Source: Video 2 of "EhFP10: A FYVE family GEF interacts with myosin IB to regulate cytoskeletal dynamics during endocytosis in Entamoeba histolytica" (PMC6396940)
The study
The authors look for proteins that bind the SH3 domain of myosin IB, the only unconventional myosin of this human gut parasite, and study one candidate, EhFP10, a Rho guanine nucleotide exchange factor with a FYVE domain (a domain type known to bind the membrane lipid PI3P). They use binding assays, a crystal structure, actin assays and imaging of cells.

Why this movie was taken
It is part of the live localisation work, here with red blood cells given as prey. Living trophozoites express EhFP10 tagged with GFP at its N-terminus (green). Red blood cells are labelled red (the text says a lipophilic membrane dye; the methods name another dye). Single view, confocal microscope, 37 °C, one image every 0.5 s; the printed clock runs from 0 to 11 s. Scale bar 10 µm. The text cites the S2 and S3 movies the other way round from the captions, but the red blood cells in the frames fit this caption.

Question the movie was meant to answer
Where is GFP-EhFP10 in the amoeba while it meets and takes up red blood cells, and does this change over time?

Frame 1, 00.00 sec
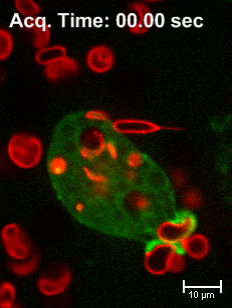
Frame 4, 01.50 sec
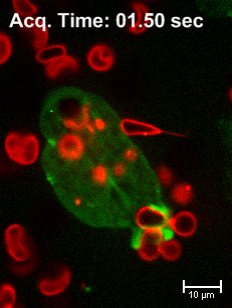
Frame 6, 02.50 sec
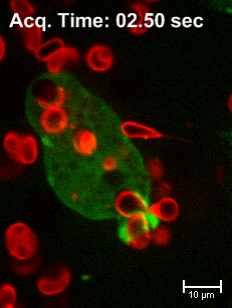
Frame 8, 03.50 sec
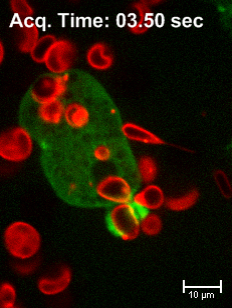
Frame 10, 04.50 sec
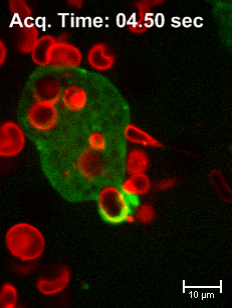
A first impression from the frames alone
One persistent GFP-EhFP10 hub serves successive bites, never fully dispersing between them. Seen: the wedge beside the first prey's neck remains after that meal parts (about 4.5 s). It is continuous with the crescent over the second prey, gathers into a stalk, and becomes the cradle around a third prey tongue by 11 s. Apparent releases at about 4.5 s and 9 s are only a few seconds apart. Inference: the cell may keep a standing feeding platform and hand EhFP10 from one closing neck to the next, rather than recruiting it anew for each prey. Reuse could explain the speed of serial eating. Continuous signal does not show that the same molecules stay, because fast exchange with the cytosol would look alike.

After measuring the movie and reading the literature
Overlapping bites may keep a feeding patch bright
In one amoeba dragging a clump of red blood cells, the cup protein EhFP10 stayed at the tail through both of the partings seen, but the patch was always gripping prey and the bites overlapped, so the movie cannot show that one patch is reused from bite to bite.

What cannot be tested comes first. Nothing in these files traces EhFP10 molecules, gives volumes, marks membrane, or shows a live GFP-only cell or an amoeba fed separated prey. Reuse of a feeding platform is therefore neither shown nor excluded.

What is seen comes from one amoeba dragging a clump of red blood cells at its rear. GFP-EhFP10 is bright there in 23 of 23 frames and clears at 0 of 2 partings. Patch GFP normalised to cytosol rises from 1588 to 2020 across the first parting (frames 8-10), holds near 2240-2478, and falls by about a quarter after the second. The wedge beside the first neck, tracked on its own, stays at 2.5-3.1 times cytosol in 11 of 11 frames, with no dip at the parting. Cytosol is steady and free red cells hardly move. The first reader was right about persistence.

The reading as one hub serving successive bites is weaker. Both cups already exist in frame 1, and the signal is in two to four pieces until frame 9. The patch touches prey in every frame; the wedge itself lies on the tip of a third red cell throughout the first parting. The third cradle surrounds small red pieces and never closes on view. The movie therefore holds no moment when a platform without prey could be recognised. Overlapping cups on gripped prey explain it without reuse. Fig 4B marks progressing and closing cups side by side in this cell, and the text gives 7-8 s per event, longer than the interval between partings.

The sister movies are mixed. In S3, an edge loses its EhFP10 and regains it at the same place within seconds, but in only 1 of 2 intervals; in the other, and in the single S1 interval, cups overlap. These are fluid cups and may not speak for red cells.

Two measurements sit badly with a simple contact account: the flat wedge, and red cells on the flank that draw no clear enrichment. Tension or crumpled membrane at the tail could contribute; clumps carried under tension at the caudal pole are published. The rear also moves at 3.5 um/s by the printed clock, against about 1 um/s reported, so claims about eating speed are unsafe.

The nearest result is Dictyostelium, where most macropinocytic cups split from existing ones. What is left as new is persistence through two partings in one Entamoeba. I put overlapping cups at about 65% and a true handed-on platform at about 15%.

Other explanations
1. Standing platform, handed from cup to cup (about 15%). For: wedge flat across the first parting; in-plane frame-to-frame overlap f1-f23; Dictyostelium cups split from existing cups. Against: no prey-free interval in 23 frames; both cups predate the movie; S3 clears once. Molecules cannot be traced.

2. Tail crumpled under tension, with EhFP10 marking packed membrane or actin rather than feeding (about 15%). For: fast movement with a stalk at f15-f19; caudal red-cell clumps under tension are published; a bright tail-end cup also occurs for endogenous EhFP10 in a fixed cell (S4 Fig E). Against: crescents follow prey outlines in f7-f12. It may act together with the best explanation.

3. Bleed-through or out-of-plane overlap as the full cause (about 5%). Against: bright red cells are dark in green. Overlap of separate cups above or below the plane is not excluded.

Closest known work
Nearest: PMC5154761 (passages opened). In Dictyostelium, 62% of macropinocytic cups (n=152) arise by splitting from existing cups. Same: a new cup inherits an existing patch. Differs: fluid, other markers, volumes, many events. Left as new: only that EhFP10 signal stays through 2 of 2 red-cell partings in 1 Entamoeba.

PMC4066688 (opened): E. histolytica carries red-cell clumps at its caudal pole, under tension. Same geometry; no cup protein imaged.

PMC8648123 (opened): EhGEF enriches at red-cell cups and disappears soon after scission. Same cycle and species; other protein; successive cups not reported in passages read.

PMC5524646 (opened): EhAGCK1 sits in trogocytic tunnels and leaves new trogosomes. Same: neck-held protein. Differs: live nucleated prey; not needed for red-cell uptake.

PMC3022777 (opened): Dictyostelium actin persists at a particle's neck for minutes, with recovery detectable within 1 s of bleaching. Same: stable neck, exchangeable molecules. Differs: one particle.

PMC3531509 (opened): EhCaBP3 is present through scission and, unlike EhFP10, stays on the phagosome.

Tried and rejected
Bleaching or gain drift: cytosol flat. Stage drift: free red cells shift at most 1.4 px. Repeated frames: all consecutive differences well above zero. Threshold choice: 1.6x, 2x and 2.5x agree that there is no dip at f9-f10. Idea that the hub persists only because the second cup replaces a vanishing wedge: rejected, the wedge itself stays flat. Idea that any red-cell contact recruits GFP: no clear enrichment at flank contacts. First S3 segmentation failed (cytosol darker than the red medium in green) and was discarded. The redo finds visible cups and the empty interval, but its totals include edge pieces of a neighbour and the scale bar, so only component areas on the main cell are used. S3 has a field jump at 3.5-4.0 s, so areas are quoted only after it. Searches on serial or sequential uptake gave no paper, by title and opening, on a persistent phagocytic hub in Entamoeba.

